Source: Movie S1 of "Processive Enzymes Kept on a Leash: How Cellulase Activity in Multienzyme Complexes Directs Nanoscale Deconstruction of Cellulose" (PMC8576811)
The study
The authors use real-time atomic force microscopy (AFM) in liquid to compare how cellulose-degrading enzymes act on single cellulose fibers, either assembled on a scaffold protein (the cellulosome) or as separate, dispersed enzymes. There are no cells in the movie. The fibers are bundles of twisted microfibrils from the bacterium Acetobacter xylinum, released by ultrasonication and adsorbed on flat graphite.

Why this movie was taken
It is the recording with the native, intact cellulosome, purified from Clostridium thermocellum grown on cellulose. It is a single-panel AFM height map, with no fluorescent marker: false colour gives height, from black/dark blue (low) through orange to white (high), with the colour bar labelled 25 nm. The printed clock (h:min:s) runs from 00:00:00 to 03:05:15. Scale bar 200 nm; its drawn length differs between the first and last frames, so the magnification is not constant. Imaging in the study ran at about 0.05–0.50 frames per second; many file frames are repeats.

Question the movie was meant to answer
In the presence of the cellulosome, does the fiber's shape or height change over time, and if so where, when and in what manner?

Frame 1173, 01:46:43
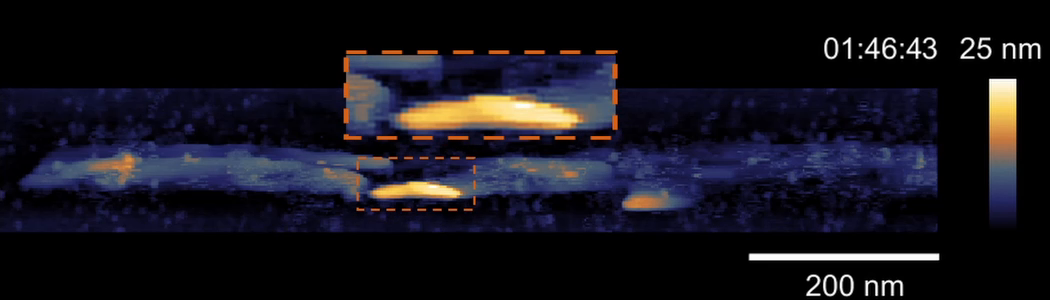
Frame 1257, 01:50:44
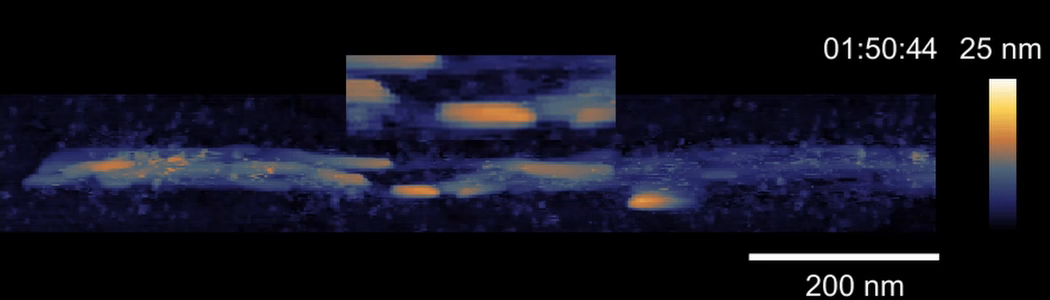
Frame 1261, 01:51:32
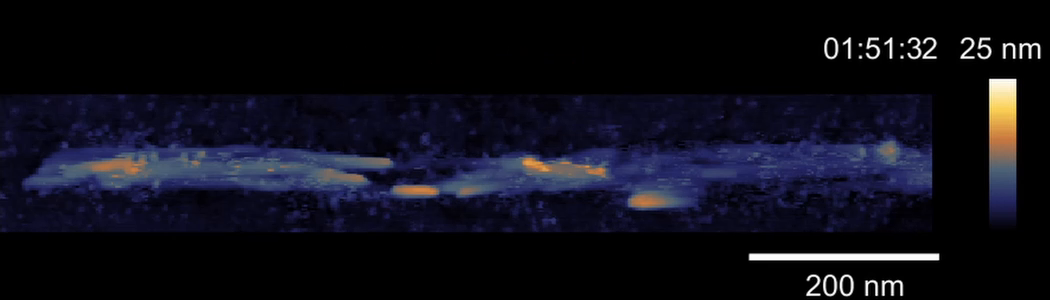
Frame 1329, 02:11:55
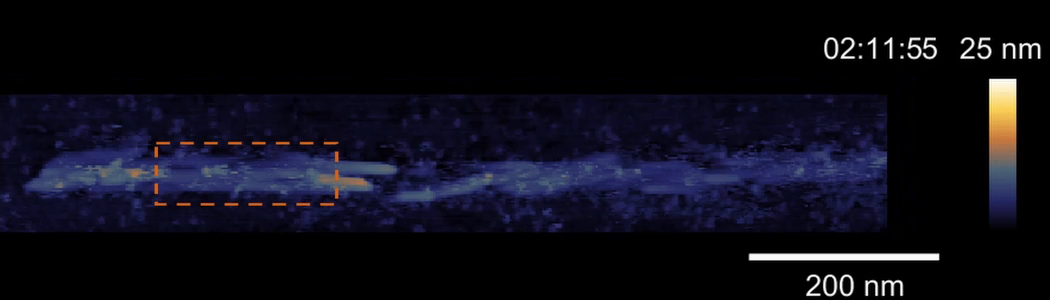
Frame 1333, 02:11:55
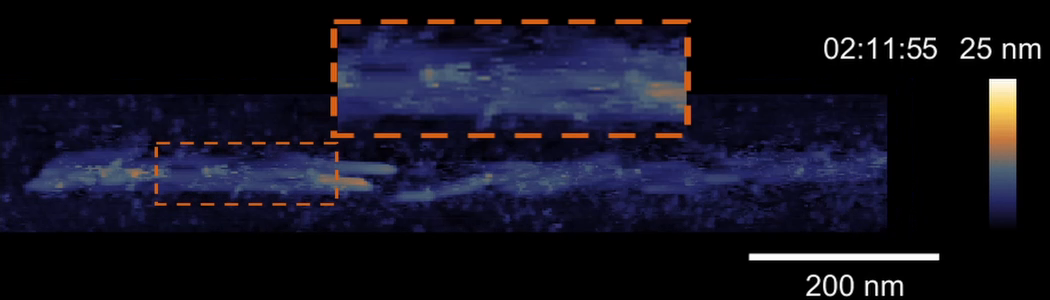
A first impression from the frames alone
A block that kept its length loses nearly half of it in about four minutes, from both ends. Seen: the block is about 95-100 nm long from 01:33:53 to 01:46:43. It carries a bulge crossing its middle at 01:48:20 and is only about 50 nm long and much lower at 01:50:44. It then holds roughly that length for nearly 20 min. Inference: opening an attack site is rate-limiting, and a visiting complex then removes many layers quickly. Retreat at both ends would need enzymes for both chain-end types, or surface cutting that ignores chain ends. C. thermocellum cellulosomes are known to carry exoglucanases of both directionalities.

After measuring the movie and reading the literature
Cellulose block loses its ends one after another
In one recording, one isolated block of cellulose about 95 nm long lost first its right end and then its left end, plus about a third of its height, within four minutes of a bump appearing on it; whether the pieces were digested, released or pushed off by the probe was not tested.

The cause of this event could not be tested: there are no raw line scans, no enzyme-free block, and only one event. What is seen is one cellulose block in one movie.

That part is sound. The block's high portion measures 91-97 nm in all nine scans before the event, then 90, 89, 64, 62 and 37 nm in scans 48 s apart. A lower cut-off gives a final 50 nm, as first reported. Height falls from about 23 to 14.6 nm and box volume by about half. The fiber to the left dips about 12% but recovers, so drift, scaling or splicing does not explain the loss.

Details change the story. The block was tied to the fiber until shortly before frame 1048, so its quiet isolated life was about seven minutes. The ends moved in turn, right by 23 nm and two scans later left by 25 nm. Yet volume loss overlapped: the right half sank before its end moved, and the left half shrank while the right end went. A protrusion wider than the block appears at 01:47:31 and again about 20 nm further left at 01:48:20. That it is a cellulosome, or the same one, is inference.

The best guess is cutting followed by release of pieces. Each end loss is near the ~30 nm cut assigned to one cellulosome, the right end was ragged and partly returned before vanishing, and the volume lost exceeds what one complex should digest at its published speed (my calculation). Against it: no loose piece is seen, the loss is not two clean lumps, and a high reported activity for Cel48S weakens the calculation. Digestion by a moving cellulosome, or the probe pushing pieces away as in Movie S2, remains possible.

The claim that both chain-end enzymes are needed, or surface cutting, does not follow: the paper infers mixed fibril orientations. Burst kinetics cannot be judged from one event. The other isolated block in this movie lost height rather than its ends (1 of 2 blocks), and none of the three other movies viewed has a comparable block.

The nearest known work is the source paper. Its caption calls cellulosome arrival followed by segment loss typical, Fig. 2A shows this block before and after, and Figs 6 and S15 show stepwise height loss. Later papers report moving cellulosomes and near-complete degradation of small fragments. Only the order of the two ends is left as new.

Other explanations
1. Mainly digestion by a moving cellulosome removing several layers, 0.25. For: the bulge shifts about 20 nm between two scans (~0.4 nm/s), close to the published ~0.5 nm/s with massive degradation; the right half falls first and progressively. Against: two scans cannot show that it is one object; the amount lost is large; the left end goes later without a clear bulge.
2. Mainly tip removal of a weakly held block, 0.15. For: the authors show the tip displacing cut fiber in Movie S2. Streaks suggest that the tip scanned along the block. Against: no long streaks or displaced volume; 2 of 2 enzyme-free fibers stayed unchanged for 60-90 min, but those were whole fibers, not isolated blocks.
3. Simultaneous retreat of both ends by two exoenzyme types, 0.05. Against: the ends move in different intervals. It is also not required: the paper infers mixed fibril orientations in a bundle, so one enzyme direction could erode both ends.
4. Drift, colour scaling or splice as the whole cause: not supported, given steady neighbours and consecutive 48-s scans.

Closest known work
Nearest: PMC8576811 (source, opened). Same: cellulosome arrival followed by segment loss, and this very block before and after in Fig. 2A. New here: only the scan-by-scan order of the two ends in one block.
PMC10877591 (opened in passages): cellulosomes move on fibrils at ~0.5 nm/s and often degrade the substrate massively. Same scale as the bulge shift; differs in following single complexes, not a block.
PMC13010264 (opened in passages): late cellulosome fragments of 150 nm or less undergo near-complete degradation, with removal of fibril segments. Same fate; no end-by-end timing in the passages read.
PMC5766998 (opened in passages): Cel48S activity only.
PMC9968341, PMC4828794, PMC5638905: abstracts only; AFM of other cellulases or LPMO.
Two last searches (an earlier AFM study of the cellulosome, and two-ended erosion of cellulose crystals) were refused at the call limit, so prior reports of two-ended shortening cannot be excluded.

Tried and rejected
Checks failed and a check measured the wrong rows; none of their measurements is used. A 70%-of-maximum end measure failed from 01:49:56 because it picked up neighbouring fiber, so fixed 10 and 12.5 nm cut-offs were used; the final length depends on this choice (50 or 37 nm). Frame 1174 has a general brightness dip (left control 80,500 against about 100,000 nm3) and frame 1270 a rise (box 16,400 nm3 after 13,700), so single-scan volumes carry errors of this order. Not run: raw line scans (not available), waiting-time statistics and dose dependence (one event, one dose), the end measure in other movies (no comparable block found).

